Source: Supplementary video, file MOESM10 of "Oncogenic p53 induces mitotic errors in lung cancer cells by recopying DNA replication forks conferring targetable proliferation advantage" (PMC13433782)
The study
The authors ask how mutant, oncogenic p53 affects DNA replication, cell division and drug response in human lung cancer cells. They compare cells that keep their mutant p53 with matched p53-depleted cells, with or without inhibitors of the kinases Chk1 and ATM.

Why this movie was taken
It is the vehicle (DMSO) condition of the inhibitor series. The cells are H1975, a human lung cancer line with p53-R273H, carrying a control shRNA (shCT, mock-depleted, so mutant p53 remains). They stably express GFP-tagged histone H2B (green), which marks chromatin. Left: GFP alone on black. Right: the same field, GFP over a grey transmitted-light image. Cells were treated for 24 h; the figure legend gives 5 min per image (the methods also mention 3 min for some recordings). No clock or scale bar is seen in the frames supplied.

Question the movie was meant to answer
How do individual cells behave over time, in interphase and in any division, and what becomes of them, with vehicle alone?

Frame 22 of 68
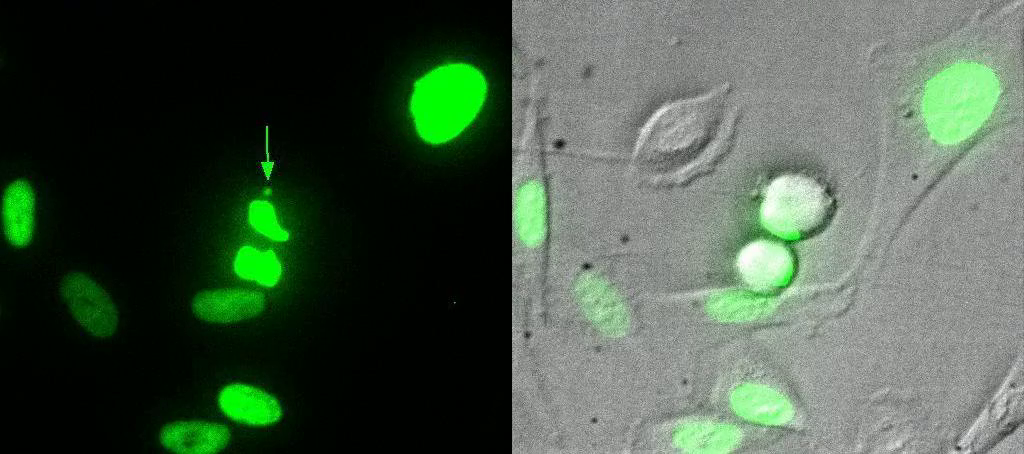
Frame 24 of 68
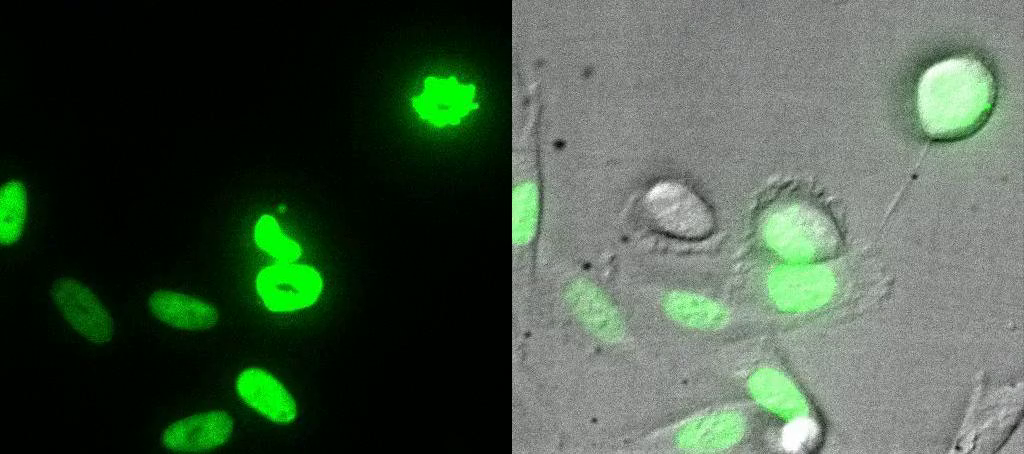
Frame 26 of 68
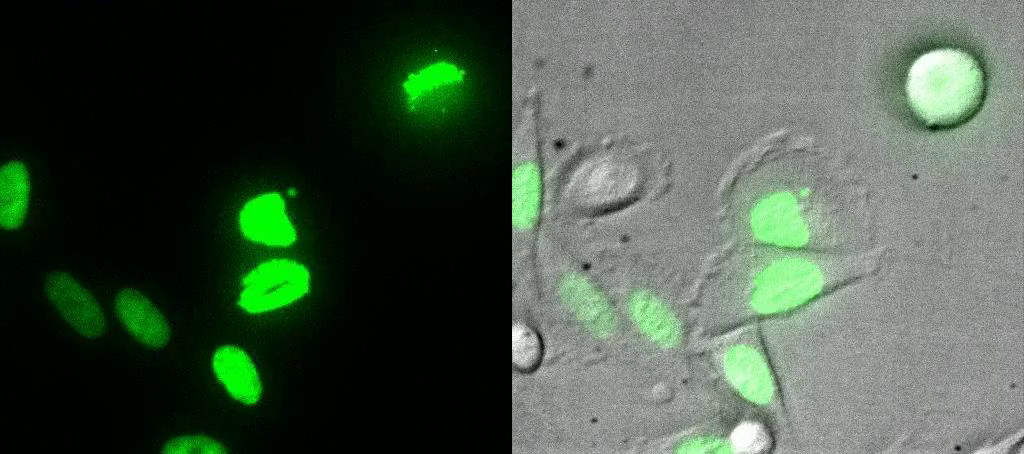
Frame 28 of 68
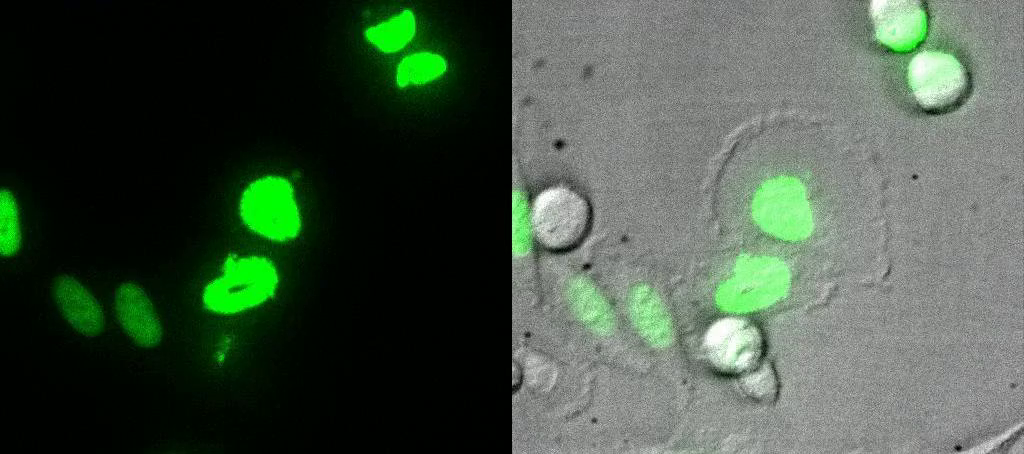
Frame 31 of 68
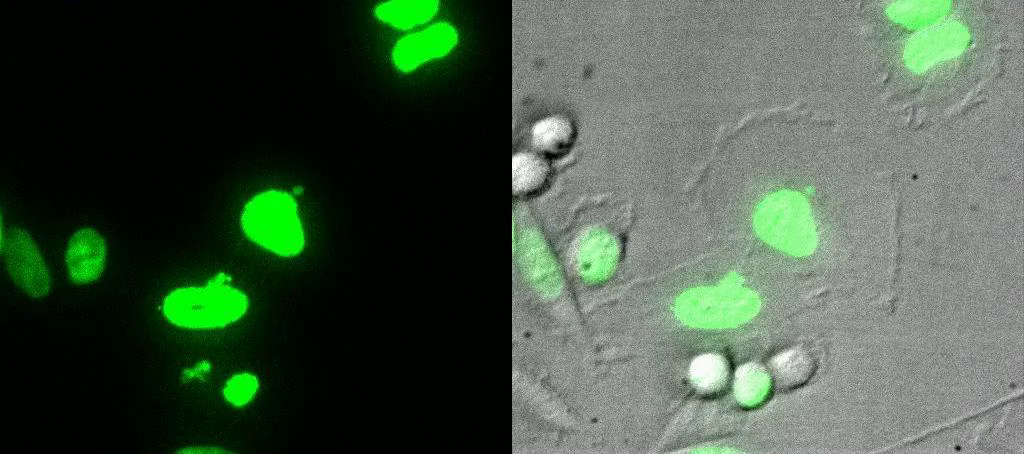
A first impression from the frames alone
A doughnut-shaped nucleus forms in only one sister and persists through interphase. Seen: from frame 24 one daughter's reforming nucleus has a central H2B-free slit. It stays visible through migration and turning (33, 41, 43), and a large nucleus with a rounder hole re-enters at 60-62. The sister has no hole. Known: telophase chromatin can reseal around a spindle pole or aster if the chromatin disc does not close. Inference: chromatin set too wide for one spindle pole, perhaps in a larger genome, may fail to close, leaving a nucleus with a stable cytoplasmic tunnel. It is a defect separate from bridges and micronuclei, and the authors' arrows do not mark it. The identity of the nucleus at 60-62 is inferred.

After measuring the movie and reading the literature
One daughter cell keeps a doughnut-shaped nucleus
After one lung cancer cell divided, one of its two daughters rebuilt its nucleus with a dark gap through the middle that lasted many frames, which looks like a known kind of division error that the authors picture without describing.

The tests that would settle this, optical sections with lamin and centrosome markers, cannot be run on these files. What follows rests on one nucleus.

When a cell finishes dividing, each daughter's chromosomes must close into one smooth nucleus. In 1 of 5 divisions that could be followed here, one daughter kept an enclosed gap. Its chromatin is a solid plate in frame 22, dips faintly in frame 23 and has a clear central slit from frame 24. The slit is seen in every frame to 36, with minima of 85 to 186 of 255. It is lost in frames 37-39 as the nucleus narrows, and returns at the same place in 40-44 as it widens. So "stays visible" is too strong. A holed nucleus entering in frames 60-62 is probably the same one, after about 13 untracked frames.

Several measurements cut against a simple hole. Only the best frames (85 to 118) are as dark as the glow 2-4 px outside the nucleus; others are shallower. The display is saturated, so the sister's lack of a gap (232 or higher from frame 25) excludes only a comparable one. A deep groove therefore remains possible.

The best reading is a doughnut nucleus made at mitotic exit. Appearance just after anaphase argues against a nucleolus. That the gap surrounds a spindle pole is inferred from other work, and the large-genome cause is untested.

No lasting repeat was found in 4 independent movies. MOESM14, p53-depleted cells, has a short ring-like case in its last three frames, and five other divisions in MOESM14 and MOESM11 gave none while in view. MOESM6 is the same cell again. Arcs that close soon after division also occur, so an incomplete early nucleus is ordinary; what stands out is its duration. No link with mutant p53 can be drawn.

The paper pictures this nucleus in Fig. 7A's last DMSO panel, arrowing only the sister's micronucleus. Fig. 5B's shCT row appears to use the other bright division, without a gap. Text passages and legends read do not mention it; supplementary images could not be displayed.

Excess TPX2 is already known to give doughnut telophases and interphase nuclei, and the toroidal nucleus is a proposed marker of chromosomal instability seen in most screened lines. What is left is a single, clear example of a known kind, and a hint that the authors' recordings could be rescored for it.

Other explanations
1. Deep groove or invagination, not a through-hole, about 0.2. For: slit shape, shallower in many frames, closes when the nucleus narrows. Against: enclosed and central from its first appearance. Needs optical sections.
2. Large nucleolus seen dark in an overexposed nucleus, about 0.07. For: dim nuclei have nucleolar dark spots, and the second bright division's daughter shows shallow off-centre patches (min about 205 to 221). Against: appears right after anaphase and is much deeper.
3. Display, compression or dust artefact, under 0.03: moves with the cell and also appears in the separate MOESM6 file and Fig. 7A.
4. Ordinary passing stage of nuclear re-formation (overlaps with the main reading). For: arcs and rings occur in other daughters (main frames 63-65; MOESM14 frames 28, 51-53). Against: this one lasts at least frames 24-44, with the break at 37-39.
5. Caused by mutant p53: untested, under 0.1. One nucleus, and a short ring-like case occurs in p53-depleted cells.

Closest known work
PMC7072206 (opened), the nearest: excess TPX2 in RPE-1 cells. Same: chromatin doughnut at telophase, followed by time-lapse, and interphase doughnut nuclei, centrosomes and microtubules in the hole. Differs: engineered TPX2 excess in non-cancer cells, with markers that this movie lacks.
PMC10822581 (opened): calls the toroidal nucleus a chromosomal instability marker with a void holding cytosol, found in 80% of screened cell lines (citing Almacellas 2021), to be counted beside micronuclei. Differs: image-analysis tool; no mention of H1975 or p53 in the passages returned.
PMC12669695 (opened by search terms; abstract): chromosome sets bend around NuMA-rich poles without Aurora A activity. Differs: returned passages do not describe a doughnut.
Verstraeten 2011 (donut nuclei with farnesylation inhibitors; title seen) and Almacellas 2021 were not opened.
Left as new: only the example in an H1975 division, with its temporary closing.

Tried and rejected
Automatic search for dark gaps: finds this nucleus and the MOESM14 ring but also many nucleoli, overlaps and edge objects (117 hits in MOESM12), and at its strict setting misses this nucleus in several frames; not used for rates. A by-eye follow-up of divisions replaced it. MOESM6 rejected as the same cell. Amplified rows of a check wrapped in brightness and were not used; a check replaces them. Timing: the stamps on Fig. 7A do not give one steady interval when matched to frames, so durations are in frames.

